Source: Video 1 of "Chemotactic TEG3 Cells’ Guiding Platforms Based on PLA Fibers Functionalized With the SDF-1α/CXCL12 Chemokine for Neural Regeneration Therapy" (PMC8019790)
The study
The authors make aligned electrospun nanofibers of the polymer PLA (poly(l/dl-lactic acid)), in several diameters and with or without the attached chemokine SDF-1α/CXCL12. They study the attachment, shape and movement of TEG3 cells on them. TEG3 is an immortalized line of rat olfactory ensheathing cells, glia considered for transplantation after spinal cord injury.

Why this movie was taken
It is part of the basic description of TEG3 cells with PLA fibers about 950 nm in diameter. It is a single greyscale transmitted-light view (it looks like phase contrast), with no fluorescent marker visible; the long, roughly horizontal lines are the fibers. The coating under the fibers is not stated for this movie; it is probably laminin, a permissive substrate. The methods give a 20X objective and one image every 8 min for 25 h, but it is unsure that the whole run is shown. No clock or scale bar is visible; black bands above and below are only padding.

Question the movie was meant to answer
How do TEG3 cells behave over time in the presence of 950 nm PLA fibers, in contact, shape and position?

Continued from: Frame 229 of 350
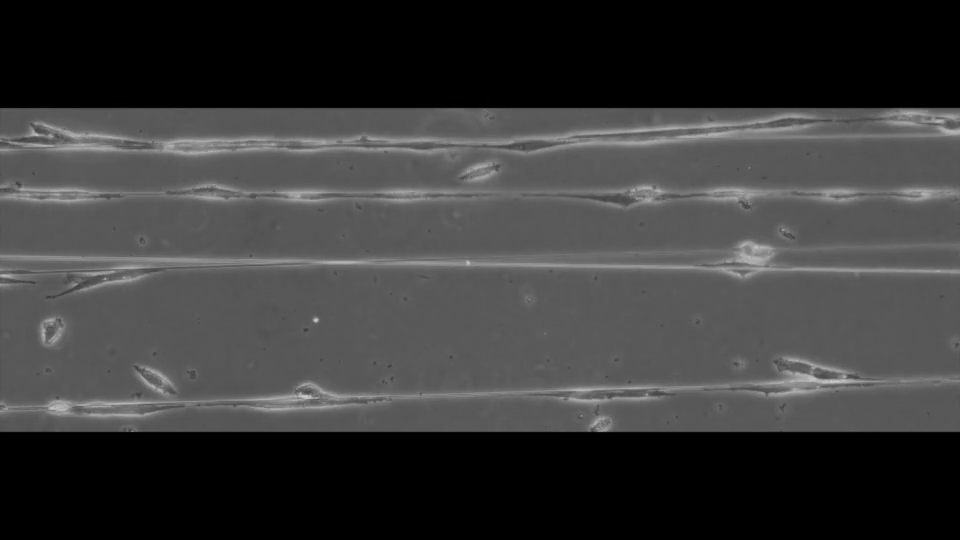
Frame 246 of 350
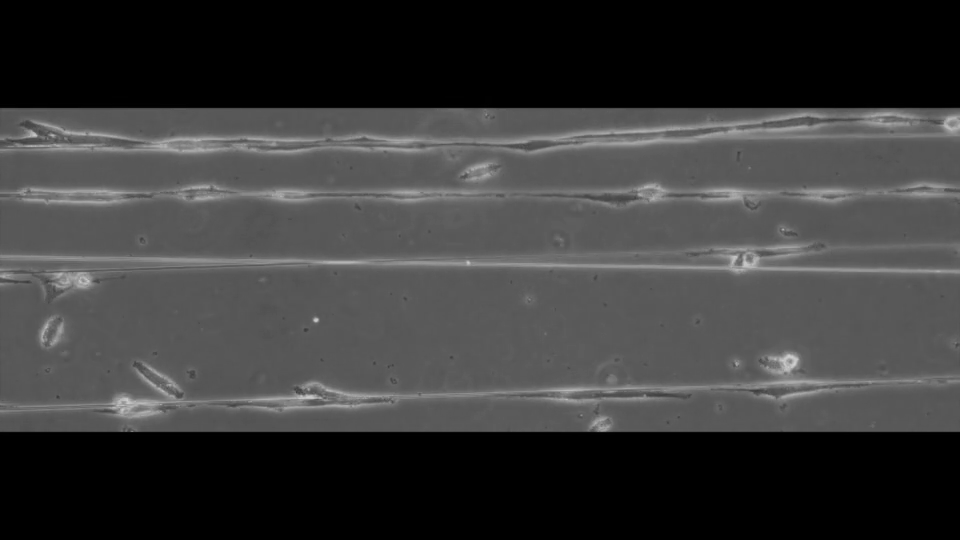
TEG3 mitosis continues, with different outcomes after rounding. Near the third fiber's near end, part of the oblique spindle rounds beside the fiber between frames 232 and 235 while the rest stays flat; by 246 the sphere has become two touching round bodies along the fiber, strongly suggesting division. That "cell" was thus probably two overlapping cells. A thin process still runs from the sphere along the fiber, perhaps a retraction fiber that could guide respreading.

Farther along, the broad body slims into a spindle on the fainter strand, while a sphere appears on the fiber between 232 and 234. A flat cell with a side foot held that stretch of fiber until 232 and is gone when the sphere appears, so the sphere is probably this neighbour entering mitosis rather than a daughter dividing again. It is two-lobed along the fiber by 244.

The oblique cell near the lowest fiber's far end, by contrast, loses its foothold between 243 and 246 and recoils into a compact body off the fiber, too abruptly to call mitosis. At the near end, the compact body that entered from the edge flattens among its neighbours by 237, and at 246 a bright body rises from about the same place. The earlier gliding cell stays a bulge on its neighbours. The lower gap spindle lengthens slightly without aligning.

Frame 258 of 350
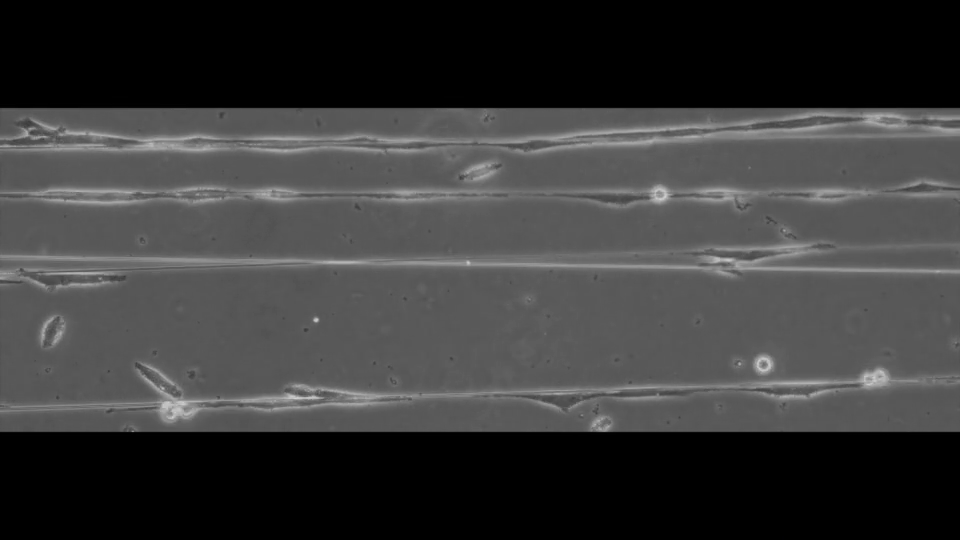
Rounding loosens TEG3 adhesion enough to return a cell to a fiber as well as release one. Beside the lowest fiber's far end, the recoiled body proves to be two cells: a sphere and a flatter partner, which also rounds by frame 254 as the two part. The first sphere, round since 246, turns two-lobed by 256 while touching the fiber, and by 258 the lobes sit farther along it. That suits mitosis, so my "recoil, not mitosis" reading was probably wrong for this part. Active pulling or drift could have carried it; the partner stays round in the gap.

At the third fiber's near end, the paired round bodies flatten by 252 into a spindle along the fiber, supporting alignment during respreading, though daughters are unresolved. At its far end, the sphere respreads between strand and fiber. A second-fiber cell becomes a smooth sphere by 254 and remains so, possibly pre-mitotic.

On the lowest fiber, the lobed body moves about a cell length and stays clustered, while a mid-fiber spindle spreads a broad foot sideways.

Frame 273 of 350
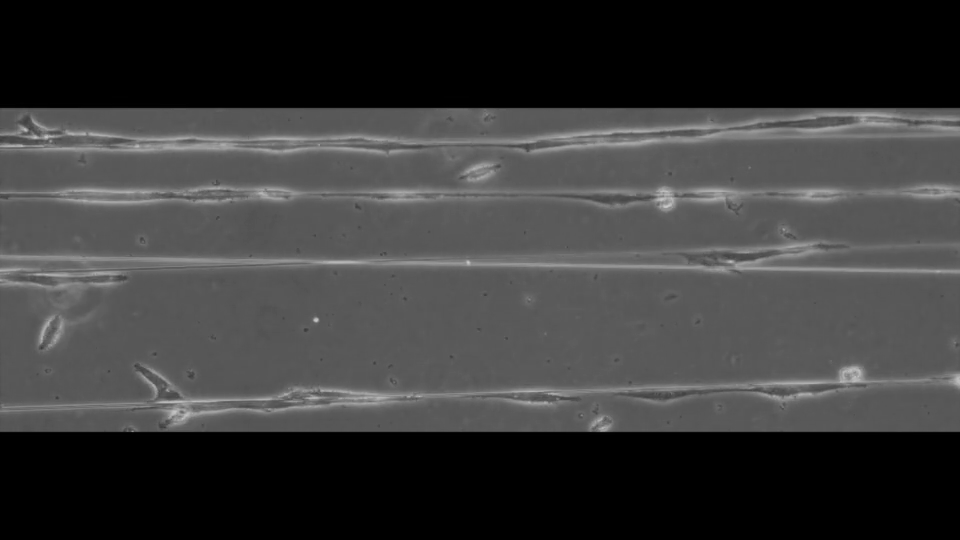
Two nearby TEG3 cells now look to have divided at staggered times. The round partner left in the gap stays a smooth sphere through frame 263, then by 265 lies more than a cell length away as two touching lobes against the lowest fiber. Mitotic rounding probably left it weakly attached, so pulling or drift could have carried it there. The lobes have not spread by 273, so capture is incomplete. The first pair keeps moving along the fiber and is nearly out of view by 268.

The second-fiber sphere also becomes two-lobed by 268, with its lobes stacked across the fiber. That is another exception to division along the fiber, after those near 119 and 226, though most lobed pairs so far formed roughly parallel to it.

Elsewhere, guidance tightens. The lowest-fiber cell withdraws its broad foot between 265 and 273, leaving a slender spindle now separate from its neighbour. At the second fiber's far end, a side-spreading cell flattens along the fiber. The escaped oblique cell instead broadens its base where it meets the lowest fiber, as the bright lobed body beside it flattens.

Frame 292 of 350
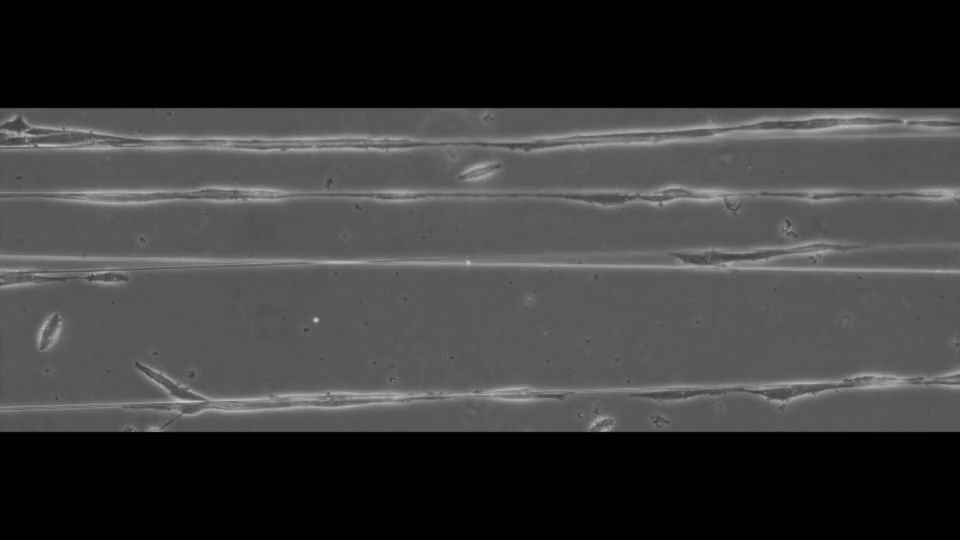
TEG3 cells that divided at or beside the fibers now regain alignment as they respread. On the second fiber, the lobes stacked across the fiber tilt along it by frame 279, one flattens from 286, and by 289 both have merged visually into a slim, bulging outline along the fiber. This is the clearest support yet that guidance acts after cytokinesis, probably as new adhesions form along the ridge. The captured pair on the lowest fiber follows, flattening in stages and lying along it by 292, so its capture is complete.

The escaped oblique cell resists. It holds a triangular base on the lowest fiber until 286, then one basal corner lets go by 289 and the cell snaps into a straight spindle. Its outer tip has not moved, so that anchor probably balances the remaining fiber foothold. The bright body below parts into two round cells by 286. One stays and flattens against the fiber; the other backs away from it and is nearly out of view by 289, a fine process still linking the two at 292. Sister or touching neighbours can thus take opposite fates at one fiber.

At the third fiber's near end, the spindle thins into two bodies joined by a fine strand, consistent with daughters or overlapping cells separating. The gap spindles stay put.

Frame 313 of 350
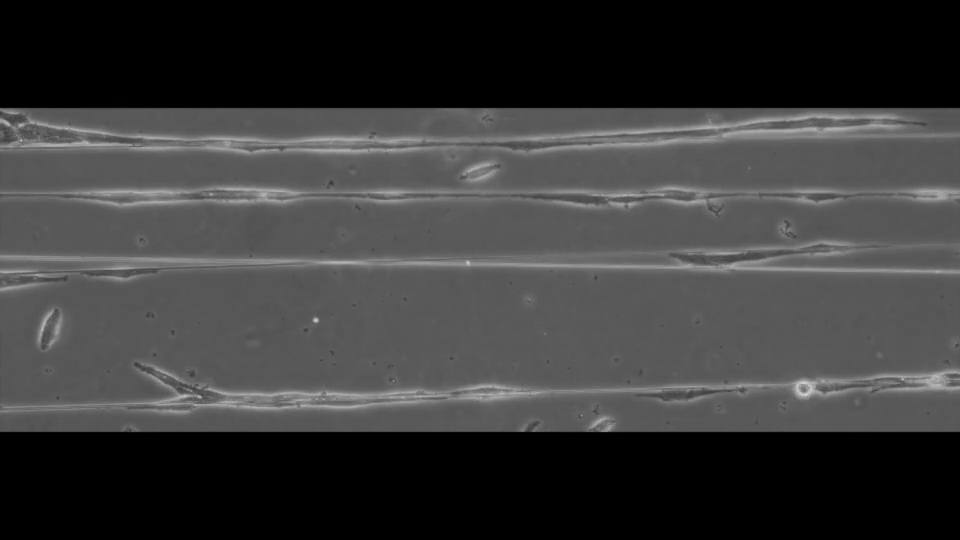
Rounding on the lowest fiber again turns a spread TEG3 cell into a compact one. The cell with a broad side foot keeps it through frame 303, then by 306 is a smooth sphere on the fiber and stays so to 313. Sustained rounding with fiber contact suits mitotic entry, but no lobes are visible yet. Farther along, a round body comes in from outside the view by 303, shifts slightly over its neighbours, then flattens by 313. It was probably a weakly attached cell re-adhering, perhaps one that left earlier.

At the third fiber's near end, the compact leading body flattens into a slender spindle along the fiber, showing alignment rebuilt by respreading.

The escaped oblique cell rebuilds a forked, broader base on the lowest fiber while its outer tip holds, so its snap to a straight spindle was temporary. At the top fiber's far end, the leading cell loses its thin connection by 306, then creeps forward again. The two established gap spindles stay put.

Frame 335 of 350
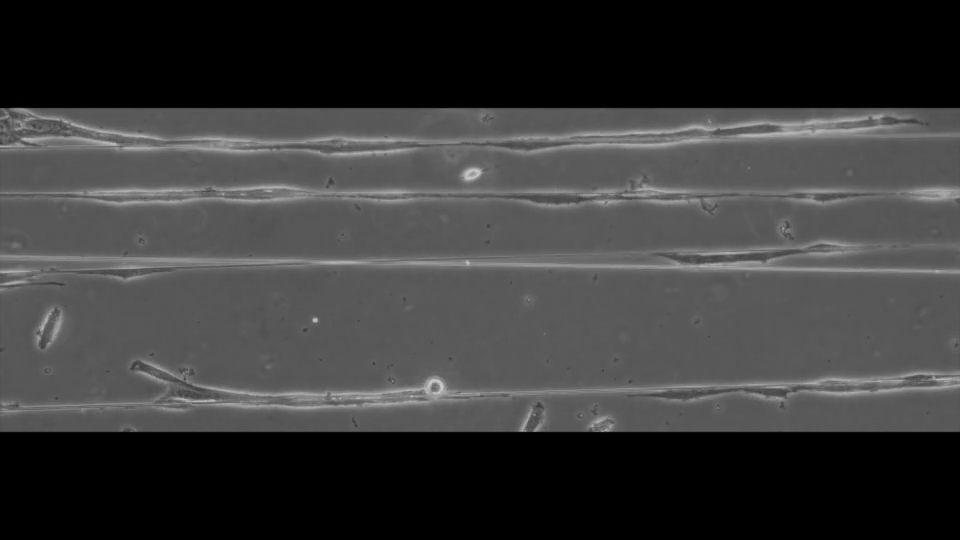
The TEG3 sphere on the lowest fiber was in mitosis: by frame 317 it is two-lobed along the fiber, by 320 the lobes are flattening, and by 324 they have merged into spread cells with a small side foot. On the top fiber, part of the leading cell's trailing region rounds up by 328, is two-lobed along the fiber at 331 and has flattened by 335, while the tip ahead stays spread. This was probably a second, overlapping cell dividing. In both cases, alignment returns almost at once, consistent with rapid re-adhesion to the ridge.

A spindle in the lowest-fiber chain rounds between 328 and 331, then shifts about its own width back along its neighbours as a smooth sphere. Mitotic entry is likely, but no lobes are visible yet.

The upper gap spindle rounds by 320 and then stays a short oval without visible daughters, so contraction or weakened adhesion is as plausible as division. The oblique cell keeps its fiber foothold and outer anchor.

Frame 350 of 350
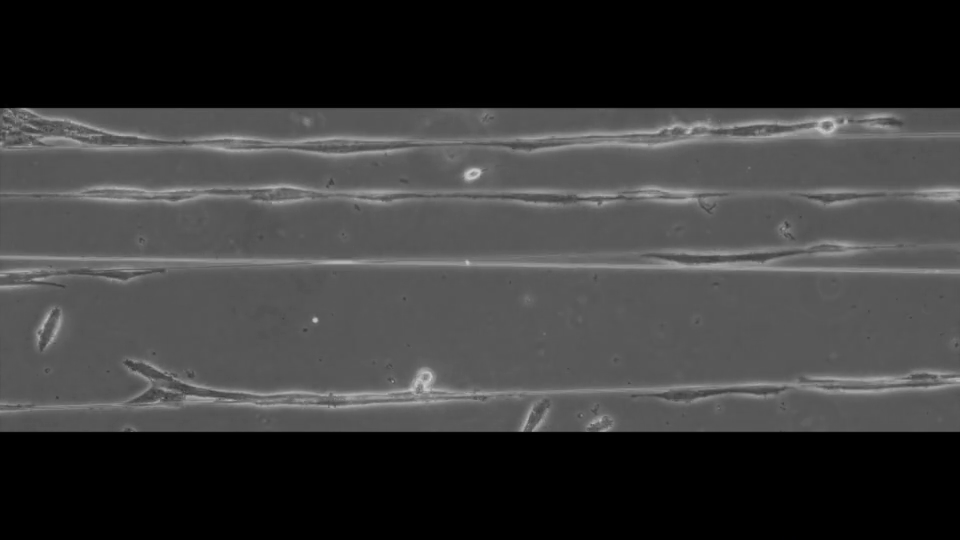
TEG3 cells end the movie still dividing on the fibers, one pair lying along its fiber and one turning away from it. The lowest-fiber sphere was mitotic: by frame 340 it has two lobes, lying somewhat obliquely to the fiber, and by 350 the pair has pivoted so that one lobe points away from it. The outer daughter is probably held mainly through its sister, and neither has respread. On the top fiber, a cell rounds by 337, holds a sphere through 345, becomes two-lobed along the fiber at 347 and is already flattening by 350. Farther along, another body rounds from 345, behind a still-elongated tip; its division is unproven.

The oblique cell pushes a basal corner along the lowest fiber into a wider fork, without boarding fully. A far-end cell there slims and separates visibly from its neighbour. The lower gap spindle barely moves. The upper one has shrunk to a small bright oval covering about half its former area. It has held a compact shape since about 318, some fourteen images, whereas spheres here became two-lobed within three to six. That argues against ordinary mitosis and for lasting contraction, failing adhesion or a dying cell. Overall, fibers maintain and rebuild alignment, but contraction, mitosis and competing anchors repeatedly interrupt it.

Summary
TEG3 glia use the thin PLA fiber as an adhesive track: tension between attachments draws each cell into a spindle, probably through integrin adhesions and actomyosin, neither of which is visible here. In other work, mouse olfactory ensheathing cells use α7 integrin to migrate on laminin [PMC4831794]. Guidance exists at frame 1. It is then repeatedly interrupted and rebuilt: cells recoil within one image interval (frames 23–28, 81–83, 145–148), slide and re-extend along the fiber. A gap cell with a foothold on the lowest fiber is captured at frames 97–100, another tears off its outer process (138–141), and another body leaves the fiber by 192. Mitotic rounding recurs, usually three to six images from sphere to two lobes (for example 33, 62, 71, 108, 226, 268, 317, 347), and most cells respread along the fiber. By 258–350, the two upper fibers carry long, nearly continuous files, probably through division, spreading and arrivals; their shares were not counted. Two gap spindles stay unaligned, and the upper one shrinks to a lasting oval after 318. The 350 frames hold only 147 different images, each shown two or three times; at 8 min per image that is about 19.5 h, so probably not the full 25 h.

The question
The movie answers this clearly as description, and partly as evidence for guidance. Fiber-contacting TEG3 cells are mostly long and parallel to the fiber (1, 105, 258, 350), while gap cells are generally shorter and point in various directions. Contact is dynamic: cells board (97–100), leave (189–192), or stay anchored both on and off a fiber (the oblique cell, 258–350). Position shifts mainly along fibers. Some shifts are quick, made while compact (64–74, 201–229); others are slow, as when a second-fiber cell carrying a hook-shaped tag advances over a cell length without rounding (78–240), then drifts partly back. Alignment therefore does not mean steady migration in one direction. The movie misses initial attachment, has few gap cells, and lacks other diameters, a fiber-free control and reliable tracking through crowding. It therefore cannot show a diameter effect or a change in speed.

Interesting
First, division may redistribute cells. Rounded bodies left the lowest fiber (184–192) or arrived beside it and divided (254–273). Mitotic loss of adhesion could make position changeable; moderate confidence, since identities are uncertain and drift is possible. Test by tracking nuclei and paxillin, with and without mitotic arrest, under controlled flow.

Second, fibers may act on division twice. Of 19 two-lobed figures, about 15 lay within roughly 25° of the fiber when first seen. In other cells, the interphase adhesion pattern biases the spindle [PMC4910015], so elongation along the fiber could set the axis beforehand. The exceptions (119, 226, 256, 268) mostly realigned afterwards, as at 124 and 289, so respreading corrects what the spindle missed. Moderate confidence: images are minutes apart, and lobes may turn before they are seen. Test by measuring spindle and daughter angles with labelled tubulin and chromatin.

Third, cells may guide one another. At the top fiber's far end, an elongated file runs beside rather than on the visible fiber (198–350), and a lowest-fiber chain collapsed in sequence (145–162). Cadherin-mediated tension transfer is possible; low confidence, as a faint fiber could lie beneath. Test with fiber labelling, cadherin blocking and laser cutting.

